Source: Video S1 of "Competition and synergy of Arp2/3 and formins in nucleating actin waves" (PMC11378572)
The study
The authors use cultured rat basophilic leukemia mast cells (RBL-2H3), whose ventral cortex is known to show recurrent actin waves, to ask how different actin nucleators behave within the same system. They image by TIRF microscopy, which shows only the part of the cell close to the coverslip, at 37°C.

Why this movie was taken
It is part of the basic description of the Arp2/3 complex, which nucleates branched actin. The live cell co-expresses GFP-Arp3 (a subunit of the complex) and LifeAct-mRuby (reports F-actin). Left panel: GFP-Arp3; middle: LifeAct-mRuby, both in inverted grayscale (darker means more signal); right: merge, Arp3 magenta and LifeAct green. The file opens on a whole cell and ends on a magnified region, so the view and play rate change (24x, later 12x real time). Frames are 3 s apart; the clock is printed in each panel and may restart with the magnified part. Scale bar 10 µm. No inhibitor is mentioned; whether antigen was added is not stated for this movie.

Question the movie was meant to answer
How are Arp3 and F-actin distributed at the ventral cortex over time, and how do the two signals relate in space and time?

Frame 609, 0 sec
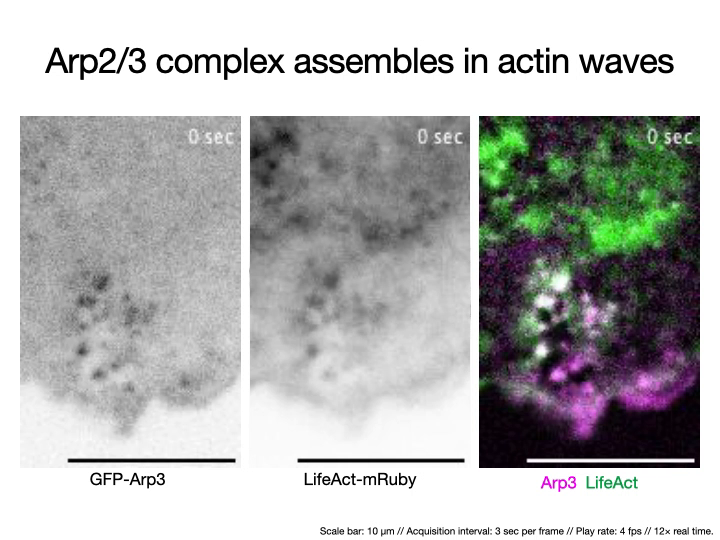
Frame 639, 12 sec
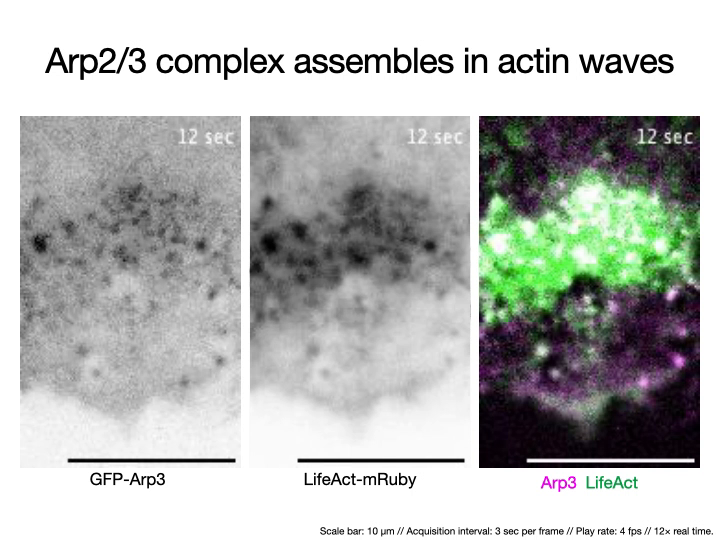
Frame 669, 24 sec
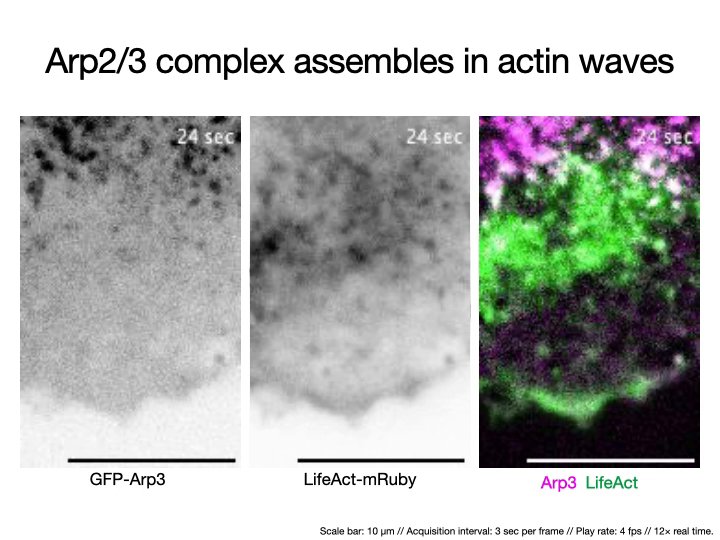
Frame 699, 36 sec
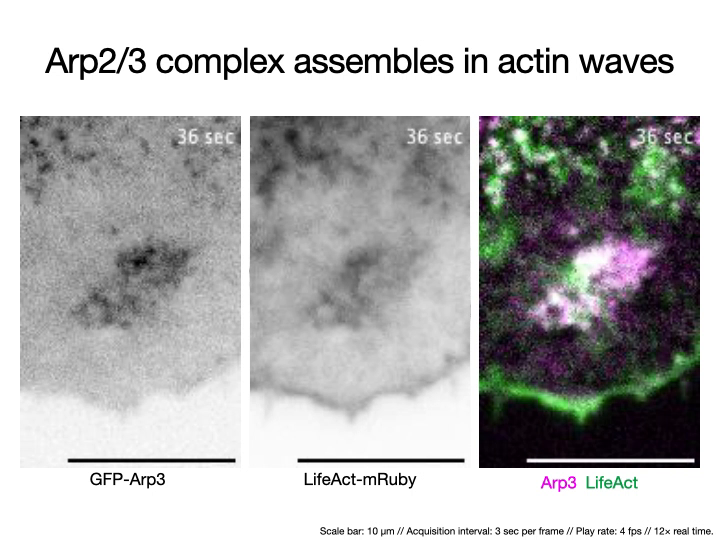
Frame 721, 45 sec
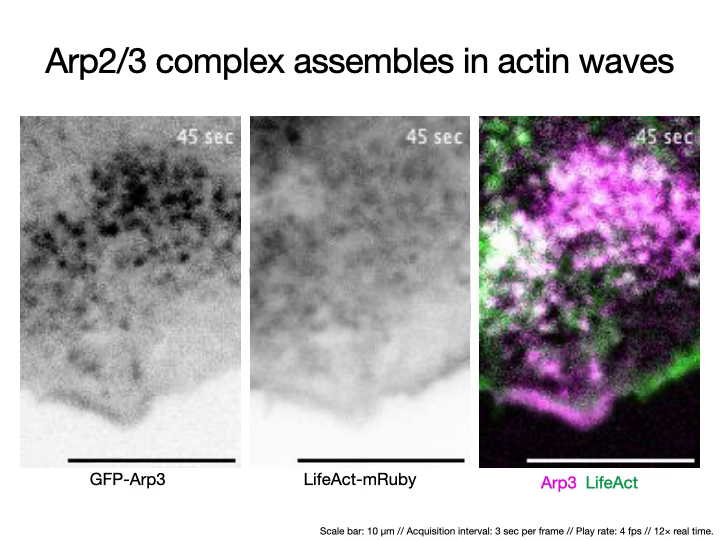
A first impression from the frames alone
Two successive waves on overlapping cortex have opposite Arp3-to-F-actin balance and different delays. Seen: at 6-12 s the first wave has a dense LifeAct band almost at once, with only moderate Arp3 puncta. At 42-45 s the next wave has much denser Arp3 over overlapping cortex while LifeAct stays weak, and LifeAct becomes dense only by about 51-60 s. Established: formins and Arp2/3 both act in waves of these cells. Inference: the Arp3-actin delay may depend on history, for example leftover mother filaments, earlier formin activity or actin supply, rather than being a fixed property of the nucleator. It could even alternate from wave to wave, but two waves cannot show alternation.

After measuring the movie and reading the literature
Successive cortical waves build actin on different schedules
In one mast cell filmed for two minutes, actin reached its peak within 6 seconds of the branching complex Arp2/3 in 97 of 228 local wave passages but 12 seconds or more after it in 120, so the delay varied from wave to wave at the same places; why is untested.

Mast cells show repeated waves on their underside in which Arp2/3, a builder of branched actin, appears as puncta and actin follows. The first reader saw two successive waves over the same cortex that looked opposite. What could not be tested comes first: there is one cell and two minutes, no second untreated Arp3/actin movie among five opened, no formin or Cdc42 in the same cell, no reporter but LifeAct, and no count of independent waves.

The observation holds. At 86 magnified sites Arp3 rises 45 then 79 units, while LifeAct gained by the Arp3 peak falls from 42 to 24 and its peak moves from 3 s to 15 s after Arp3. The delay lengthens at 86% of sites; the full inversion holds at 66%. Inside puncta the actin-to-Arp3 slope falls from 0.87 to 0.37. Two corrections: actin starts with Arp3 in both waves, and total actin gain is larger in wave 2 (62 vs 49), so only the prompt part is reduced.

Over the whole cell, of 228 local passages 97 have a lag of 6 s or less, 11 of 9 s and 120 of 12 s or more. Simulated LifeAct with a fixed response does not reproduce this spread, and FMNL1-to-Arp3 lags in another movie are tight, 279 of 326. Against discrete types, the prompt fraction is continuous, and BIC prefers two Gaussians in the controls too.

That the delay is not fixed is supported. The reader's history idea is not established: residual actin was similar before both waves and the contrast survives at 32 matched sites, though more residual does go with shorter lag (-0.35 to -0.40). There is no alternation. Larger Arp3 pulses go with later actin within sites (0.51), but not across the five scorable clusters (-0.10).

A prompt plus a slow actin component in varying proportion describes the data. A shift between Arp2/3 and formin or Cdc42 input is one possible cause, as partial Arp2/3 inhibition is reported to strengthen actin waves. LifeAct bias remains open.

The paper reports a single mean lag of 2.3 s. Figures 6, 7C and S6 show this experiment without a per-wave lag; the punctum strip in 6F is compatible but undiscussed. Searches found nothing closer. The decisive test is a per-cycle lag histogram from the authors' 28 Arp3/LifeAct cells, then a third colour for formin and another actin reporter.

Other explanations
1. Residual actin (the reader's leftover filaments), about 15%: as main cause disfavoured, because the contrast survives at 32 residual-matched sites. Against my reading: more residual goes with shorter lag, rho -0.40 (n=86 pairs) and -0.35 (86 zoom sites), the direction the reader predicts. Its relation with prompt gain is opposite (-0.20, p=0.07; -0.29), and both may be partly mechanical since residual is subtracted.
2. Alternation or interval: no negative wave-to-wave relation (lag 0.10, n=86; prompt/Arp3 +0.22, p=0.05). Previous interval vs lag -0.27 and previous Arp3 vs lag -0.20 are weak but not zero; about three waves per site cannot exclude history.
3. Monomer or LifeAct shortage, about 15%: cell-wide Arp3 and LifeAct do not predict prompt/Arp3 (-0.01, 0.02), and cell-wide LifeAct vs lag is only 0.16; local shortage untested.
4. Front speed: slowness vs lag -0.09, vs prompt/Arp3 0.11; unlikely. Slowness does relate to Arp3 rise (-0.33).
5. LifeAct reporting bias, about 20%: not testable, only LifeAct was used.
6. Actin already rising before Arp3: LifeAct trend just before Arp3 onset correlates with prompt/Arp3 (0.46) and lag (-0.31); phase of an earlier actin cycle could contribute.
7. Display, focus, bleaching, replay: under 5%.

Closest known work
Nearest, and the only paper opened: PMC11378572 (source). Same cells, markers and movie; one mean Arp3-to-actin delay and Arp2/3-formin antagonism under CK-666. Left as new: in one untreated cell that delay and the prompt actin per Arp3 vary from wave to wave at the same sites. Seen only as abstract openings, not tests: PMC3206032 (ventral adhesive F-actin waves with Arp2/3), PMC9206115 (Rho/F-actin excitability in frog and starfish), PMC12839969 (formin-to-Arp2/3 assembly in fly embryos), PMC12111861 (review of phagocyte actin waves). Seven searches, titles and abstracts of open papers only, found nothing closer; earlier mast-cell wave papers by the same group did not surface and were not read.

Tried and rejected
Residual LifeAct, interval, previous Arp3, cell-wide levels and front slowness as predictors: weak, null or mixed. Alternation: not seen. First event count (380) included incomplete cycles, about 10% censored; replaced by 228 complete cycles. Wave-level clustering failed. BIC as proof of two classes rejected, since controls also prefer two Gaussians. Arp3 rise vs prompt/Arp3 (-0.50) discounted: Arp3 is in both terms. FMNL1/Arp3 rise ratio varies more (CV 0.51) than LifeAct/Arp3 (0.35), so ratio variability is not special to LifeAct; only the timing spread is.

